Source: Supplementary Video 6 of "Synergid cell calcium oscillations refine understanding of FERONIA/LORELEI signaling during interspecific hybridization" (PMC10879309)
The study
The authors film living, dissected Arabidopsis thaliana pistils by confocal microscopy while pollen tubes meet the synergid cells, which flank the egg in the ovule. They compare pollen from the same species, other species or a mutant, on wild-type females or females lacking the receptor kinase FERONIA (fer) or its co-receptor LORELEI (lre).

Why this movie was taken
It is the cross of a fer mutant A. thaliana female with wild-type Arabidopsis lyrata pollen (label in frame). Synergid cells express the FRET calcium sensor Yellow Cameleon 3.60 (pMYB98:YC3.60); calcium is measured as the YFP/CFP ratio, so brightness alone is not a direct calcium reading. The A. lyrata pollen carries no fluorescent reporter. Single view, apparently fluorescence over a transmitted-light image; the colour assignment is not stated. The tilted frame with black corners is probably from drift correction. Images were taken every 10 s, from before contact to 1 h after; no clock or scale bar is visible in the frames shown.

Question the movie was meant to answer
What do calcium and the cells do in fer synergids when a pollen tube of another species arrives?

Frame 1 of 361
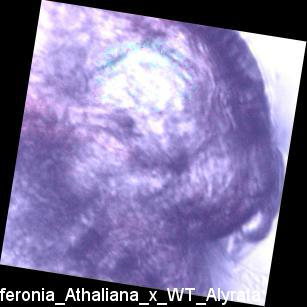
The subject is the receptive end of an Arabidopsis ovule, where two synergid cells flank the egg inside layers of maternal integument. Synergids secrete attractants that draw a pollen tube through the micropyle, then negotiate its arrival at their membrane-rich filiform apparatus. In same-species crosses, FERONIA and LORELEI act there in pollen tube reception: synergid calcium oscillates after contact, the receptive synergid degenerates, and the tube stops and bursts to release its sperm. Without FERONIA, tubes typically keep growing inside the ovule without bursting [PMC4412406]. This cross asks whether fer synergids still raise calcium, and survive, when the tube comes from A. lyrata, a species whose tubes reach wild-type A. thaliana embryo sacs but often overgrow there unreceived [PMC4792959].

At this starting point the synergids are probably intact and near resting calcium. Their overlay follows the same scale as the study's companion movies, which looks like a map of the YC3.60 YFP/CFP ratio, and at the margin of the region it lies only slightly above the surrounding tissue. The centre is nearly saturated where the overlay adds to a bright patch, so only the margin can be read, and the two synergids cannot be told apart. A narrow, curved structure at the ovule's outer edge could be the unlabelled tube or maternal tissue; I cannot identify a tube touching the synergids, consistent with filming from before contact.

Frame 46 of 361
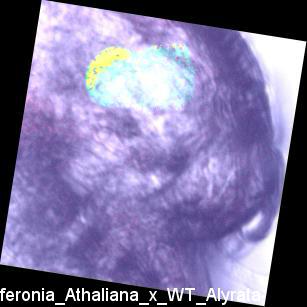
One end of the synergid region is probably firing calcium pulses that build into a sustained rise. The YC3.60 overlay, read as a YFP/CFP ratio map, creeps up at one outer shoulder from about 3.3 min, then flashes to a high ratio at 4.5 min and loses most of that within 10 s. Further peaks follow near 5.5 and 6 min, and from about 6.7 min the peaks merge into a high crescent along that margin. Smaller flashes touch the tip of the opposite shoulder from 4.8 min on, with a shallow notch between the two, so these may be the two synergids responding unequally.

The surrounding tissue barely moves between frames and keeps its texture through the first flash, so refocusing is an unlikely cause. There is no scale bar, so the size of the rise is unknown. If the ratio reading is right, fer synergids can start repeated calcium rises, half a minute to a minute apart, without FERONIA. The region keeps its outline, with no sign of collapse. The unlabelled tube is not identifiable, so contact as the trigger remains a guess.

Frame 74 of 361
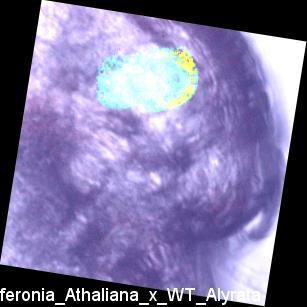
The calcium rise has probably spread to the whole synergid region while its peak passed from the first shoulder to the second. Over about 4.7 min the high-ratio crescent at the first shoulder holds to about 9 min, then shrinks in steps. A brief lift of the whole region comes at 10 min, lasting one frame, and from about 10.5 min the ratio climbs everywhere, including the far side facing the ovule interior. The second shoulder rises most, reaching a high band along its outer margin in under a minute and holding it for well over a minute. It is starting to weaken as the first shoulder drops back almost to its starting level.

If the shoulders are the two synergids, one is recovering as the other peaks; in wild type, receptive and persistent synergids also show distinct calcium patterns [PMC11593715]. The neighbouring tissue shows no focus step at the onset, and both margins are not shifted in opposite directions as a channel misalignment would do, so a real YC3.60 response is likelier than movement. Calcium entry and removal would then both work without FERONIA. The region keeps its size, so neither end shows collapse. No tube is identifiable, leaving the trigger unknown.

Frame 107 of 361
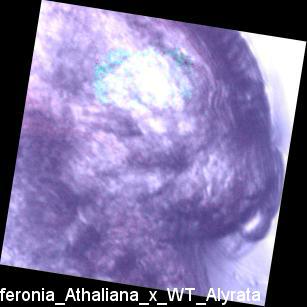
The synergids' region-wide rise has ended, and the YC3.60 ratio has returned to about its starting level. The second shoulder falls from its high band at 12.5 min to near baseline by about 14 min, while the rest of the region falls with it. A small refocusing at about 12.5 min may sharpen one step, but the decline continues steadily for more than a minute after it. If the overlay is the YFP/CFP ratio, these fer cells can clear a large rise without FERONIA within about 1.5 min.

From 15 to 17 min both margins sit at or just below where they began, and the smooth edge turns ragged. That fits the noise of a ratio measured at the dim rim of the sensor, not sensor leaking from a dying cell, since the region keeps its full outline. A slight recovery at the first shoulder at the very end coincides with a sudden change of focus across the tissue at about 17.5 min, so it need not be calcium. No tube arrival or burst is identifiable.

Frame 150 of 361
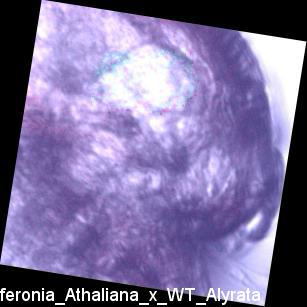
The synergid region shows a second, much weaker elevation, at both shoulders nearly together, and then settles again. The YC3.60 ratio lifts at the first shoulder from about 17.7 min and at the second by about 20 min, with one brief flash at the second shoulder's outer tip at 19.8 min. Both ease back over the last 2 min or so. The lift is a fifth or less of the earlier peaks. If these are the two synergids, a modest shared calcium rise would fit, with calcium entry and clearance both working without FERONIA.

A common cause is also plausible, because the elevation begins with the focus change at 17.5 min and its decline follows another small refocusing near 23 min; only the short flash falls clear of both. The region keeps its overall outline, so neither synergid visibly collapses. The integument's changing bright patches do not trace an advancing tube, so arrival and bursting remain undetected.

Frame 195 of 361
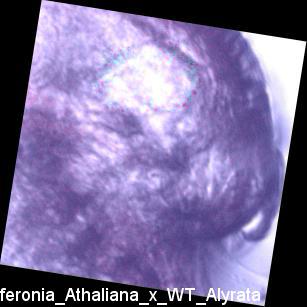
The synergids are probably back near resting calcium and show no sign of dying. Over these 7.5 min the YC3.60 ratio at both shoulders drifts slowly to slightly below its level at the start of filming, with no peak at any 10 s step. The shoulder farther from the ovule's outer edge keeps a faint band that turns patchy and thins to specks, while the opposite shoulder only flickers.

Specks of very low ratio also begin to appear around the rim. They come and go from frame to frame, so they are probably noise as the sensor dims with repeated imaging, not local calcium changes. The centre is too bright to read. The synergid region keeps its outline, with no abrupt shrinkage that would suggest degeneration of one cell. No tube is identifiable, so I cannot tell whether this quiet follows a response to a tube or precedes contact.

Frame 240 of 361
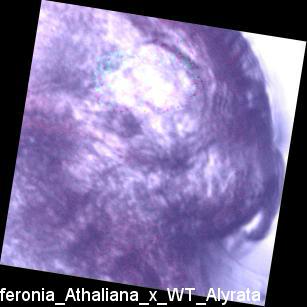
The fer synergids probably stay at resting calcium. At the shoulder farther from the ovule's outer edge a broad, faint YC3.60 patch appears early in this interval and persists, splitting and re-forming, but its average ratio is no higher than over the previous 7 min and remains below the level at the start of filming. The opposite shoulder shows only faint, intermittent signal.

The patch becomes broader as the tissue refocuses at about 33 min, so it is more likely sensor brought into a better view than a renewed calcium rise. No pulse like the early ones occurs at any 10 s step.

The region still gives a ratio signal around its whole margin, which argues against rupture of a cell, though the saturated centre cannot be inspected. I see no advancing tube or burst, so contact remains unconfirmed.

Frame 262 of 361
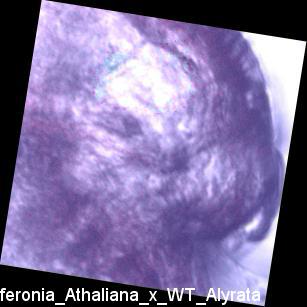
The fer synergids are probably holding steady, with no new calcium response. The YC3.60 patch at the shoulder farther from the ovule's outer edge pales slightly over the first 2 min, then looks more like a continuous band along the same margin by the end, but its ratio changes no more than its frame-to-frame flicker. No brief spike occurs at any 10 s step. That fits a standing pool of sensor in an intact cell at resting calcium better than a sustained elevation.

The opposite shoulder stays faint, so any second synergid shows no clear response either. The bright core ends less uniform, crossed by thin darker streaks, but the neighbouring integument folds change in sharpness too, so a focus shift is likelier than cytoplasm breaking down. The preserved outline argues against degeneration. No A. lyrata tube or burst is identifiable, so this quiet cannot be tied to contact.

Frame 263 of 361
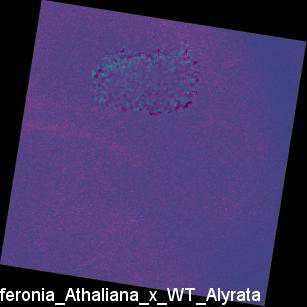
The synergids probably did not change in this 10 s step; what disappears is the transmitted-light view. Integument texture, the ovule's edge and the empty medium outside it all vanish together, which no cell death or tube burst could cause, so this points to an illumination or detector change.

With that layer gone, the YC3.60 overlay stands alone and shows what it reports. It is not a picture of sensor brightness: inside a roughly oval domain the values scatter above and below the flat surroundings, most at the rim, as a YFP/CFP ratio does where the sensor is dim. The average inside nearly equals the surroundings, a little higher along the margin farther from the ovule's outer edge. The fer synergids are therefore probably at resting calcium.

The domain is as large as the region was during its early rise, which argues against rupture of either half. No boundary divides it, so I cannot tell whether one or both cells are included. The saturated core of my earlier notes was mostly transmitted light, which added to the ratio map but did not create the early high-ratio crescents. The unlabelled A. lyrata tube cannot be followed here.

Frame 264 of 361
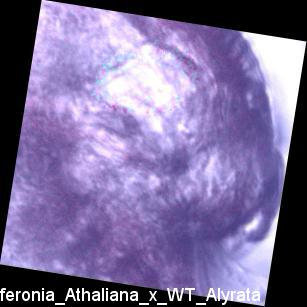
The fer synergids most likely came through the interruption unchanged. The integument folds, the ovule's edge and the medium outside it all return together within 10 s, so the blank view was a one-frame loss of transmitted light and not a cellular event.

YC3.60 is again clearest as a thin, broken band at the shoulder farther from the ovule's outer edge, on the margin of the oval sensor domain exposed a moment ago. The rest of that domain is now hidden under bright background. The "shoulders" are therefore probably the visible rim of a larger sensor-filled region, so their differences are weak evidence for two synergids responding separately, as I had suggested.

The retained band argues against sudden sensor loss from at least one cell, but its patchiness is no more than flicker and shows no calcium spike. I still cannot identify an A. lyrata tube or a burst.

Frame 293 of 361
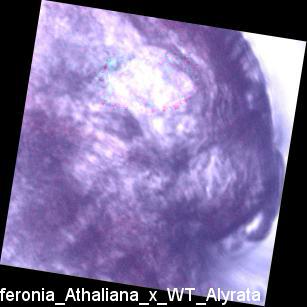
The fer synergids are probably still intact and show no new calcium response over these 4.8 min. The YC3.60 overlay at the margin farther from the ovule's outer edge alternates between a broken band, scattered specks and a compact patch, but its average ratio stays flat at every 10 s step, slightly below the level at the start of filming. The compact patch in the last frame comes with a small change of focus, so it is probably not a calcium rise.

Specks of very low ratio come and go around the rim and are now commoner than half an hour ago; by the end they line the side facing the ovule interior. A calcium gradient across the region is possible, but increasing noise as the sensor dims is likelier, because the specks reshuffle between frames. The early crescents were different: broad, high and coherent over many frames.

The sensor-bearing region keeps its outline, which argues against rupture. A small rounded feature beside it sharpens as the neighbouring tissue changes focus, so I would not call it a pollen tube tip. Arrival and bursting of the A. lyrata tube remain undetected.

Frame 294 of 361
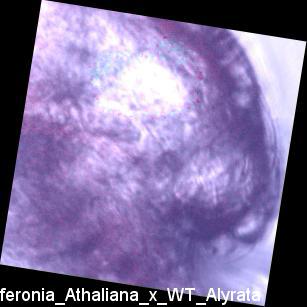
The whole ovule probably shifted relative to the imaging plane in this 10 s step, and the fer synergids are now seen at a different depth or position. The ovule's edge moves inward and the distant integument folds are redrawn along with the sensor region. A synergid collapse or tube burst would start locally, so refocusing or a sample jolt fits better.

YC3.60's compact patch at the margin farther from the ovule's outer edge becomes a diffuse cloud, and a similar one appears at the opposite shoulder. A calcium rise in both cells at once is possible, but a new section through the same sensor-filled region explains it more simply. The row of specks facing the ovule interior largely goes, supporting my view that it was no calcium difference.

The bright core persists, giving no sign of collapse. The small rounded feature is lost with its plane, so it gives no evidence of a tube tip; no A. lyrata tube or burst is identifiable.

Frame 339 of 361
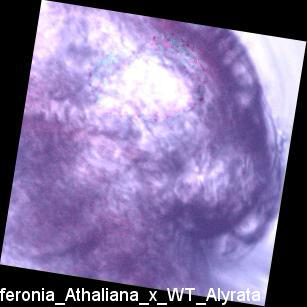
The fer synergids probably remain intact and show no calcium response over these 7.5 min. The YC3.60 ratio at both shoulders stays low and speckled, sinking slowly with no pulse at any 10 s step. The low-ratio specks facing the ovule interior return within about 1 min, so their loss in my last note was only temporary; they outline the far rim of the sensor region and are probably noise where the sensor is dimmest. That rim still encloses the whole region, so neither half has been lost.

Outside the synergids, a small refractile body travels along the ovule's outer surface from about 51 to 55 min, covering more than the length of the synergid region. It leaves the view and returns, then comes to rest on the flank, where irregular material gathers. A growing A. lyrata tube should leave a shank behind its tip, and none is seen along the path in view, so loose material carried over the surface is likelier. It never comes near the synergids, so contact remains unshown.

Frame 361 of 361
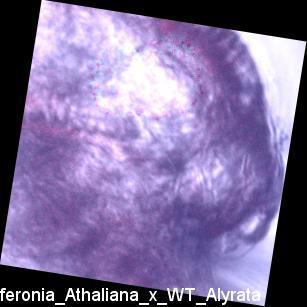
The fer synergids probably end the recording intact and at resting calcium. Over these last 3.7 min the YC3.60 ratio at both shoulders stays low and flat, and low-ratio specks still trace the full outline of the sensor region. The bright core becomes irregular on its side away from the ovule's outer edge, but that core is mostly transmitted light and the neighbouring folds are sharpening too, so a slow refocus is likelier than early degeneration.

The refractile material that gathered on the ovule's flank stays in place. It reached there as a moving body without a visible shank, so it is probably loose material, though an arrested or burst tube outside the ovule cannot be excluded.

The hour therefore shows probable calcium responses confined mainly to the first quarter, followed by return to rest without synergid collapse or an identifiable tube burst. That fits calcium signalling that persists without FERONIA while reception fails, but with contact unseen, the movie cannot show that a tube triggered the rises.

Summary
Synergids attract a pollen tube and, through FERONIA and LORELEI, normally control its reception: same-species crosses show calcium oscillations, degeneration of the receptive synergid and tube burst. Here the YC3.60 overlay probably maps the YFP/CFP ratio, as in the study's companion movies, and fer synergids show clear rises in it. One shoulder of the synergid region flashes at 4.5 min, peaks again near 5.5 and 6 min, and stays high from about 6.7 to 9 min. From about 10.5 min the whole region rises and the second shoulder peaks, holding to about 12.5 min; both return to baseline by about 14 min. A lift of a fifth or less follows from about 17.7 to 23 min, but refocusing brackets it. After that the ratio stays flat, slightly below its starting level, to 60 min. Loss of transmitted light for one frame at 43.7 min exposes an undivided oval domain near baseline, and a focus shift at 48.8 min resections the tissue. The region keeps its full outline to the end.

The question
The movie answers this for calcium and cell survival, but not for the tube. Calcium probably pulses and then rises across fer synergids in the first 14 min (frames 28 to 84), without FERONIA, and is cleared. The tissue neither moves nor changes focus at the start of these rises, so focus drift does not explain them; the missing scale leaves their size unknown. No synergid visibly collapses: in the companion wild-type same-species movie about half of the sensor domain vanishes within 30 s of a final, saturating rise, whereas here the outline is as large at frames 263 and 361 as at frame 61. Both synergids therefore probably survive, although the boundary between them is not resolved. No A. lyrata tube is identifiable entering the ovule, so contact, its timing and any burst inside are not shown. Survival after a calcium response fits failed reception, but the link to a tube is inferred.

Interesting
1. Brief peaks come before a sustained rise. The companion wild-type A. thaliana × A. lyrata movie also shows many brief peaks before a long one, so the fer response may keep the same overall sequence. Confidence is moderate for the sequence here, low for the comparison, with one movie each. Ratio traces per synergid from several ovules, and from unpollinated fer ovules, would test it.

2. The peak passes from one shoulder to the other at about 10 to 11 min. The two synergids may respond in turn, or one wave may cross a shared region. Confidence is moderate in the order, low in assigning cells. Unsaturated z-stacks without transmitted light, with a membrane marker, would decide.

3. A narrow, curved structure at the ovule's outer edge keeps its place all hour and is probably maternal tissue. Separately, a refractile body travels along the ovule surface from about 51 to 55 min and stops on the flank. It leaves no visible shank, so it is probably loose material and not a growing tube. Confidence is moderate that neither is a growing tube; labelled A. lyrata pollen or callose staining would identify them.

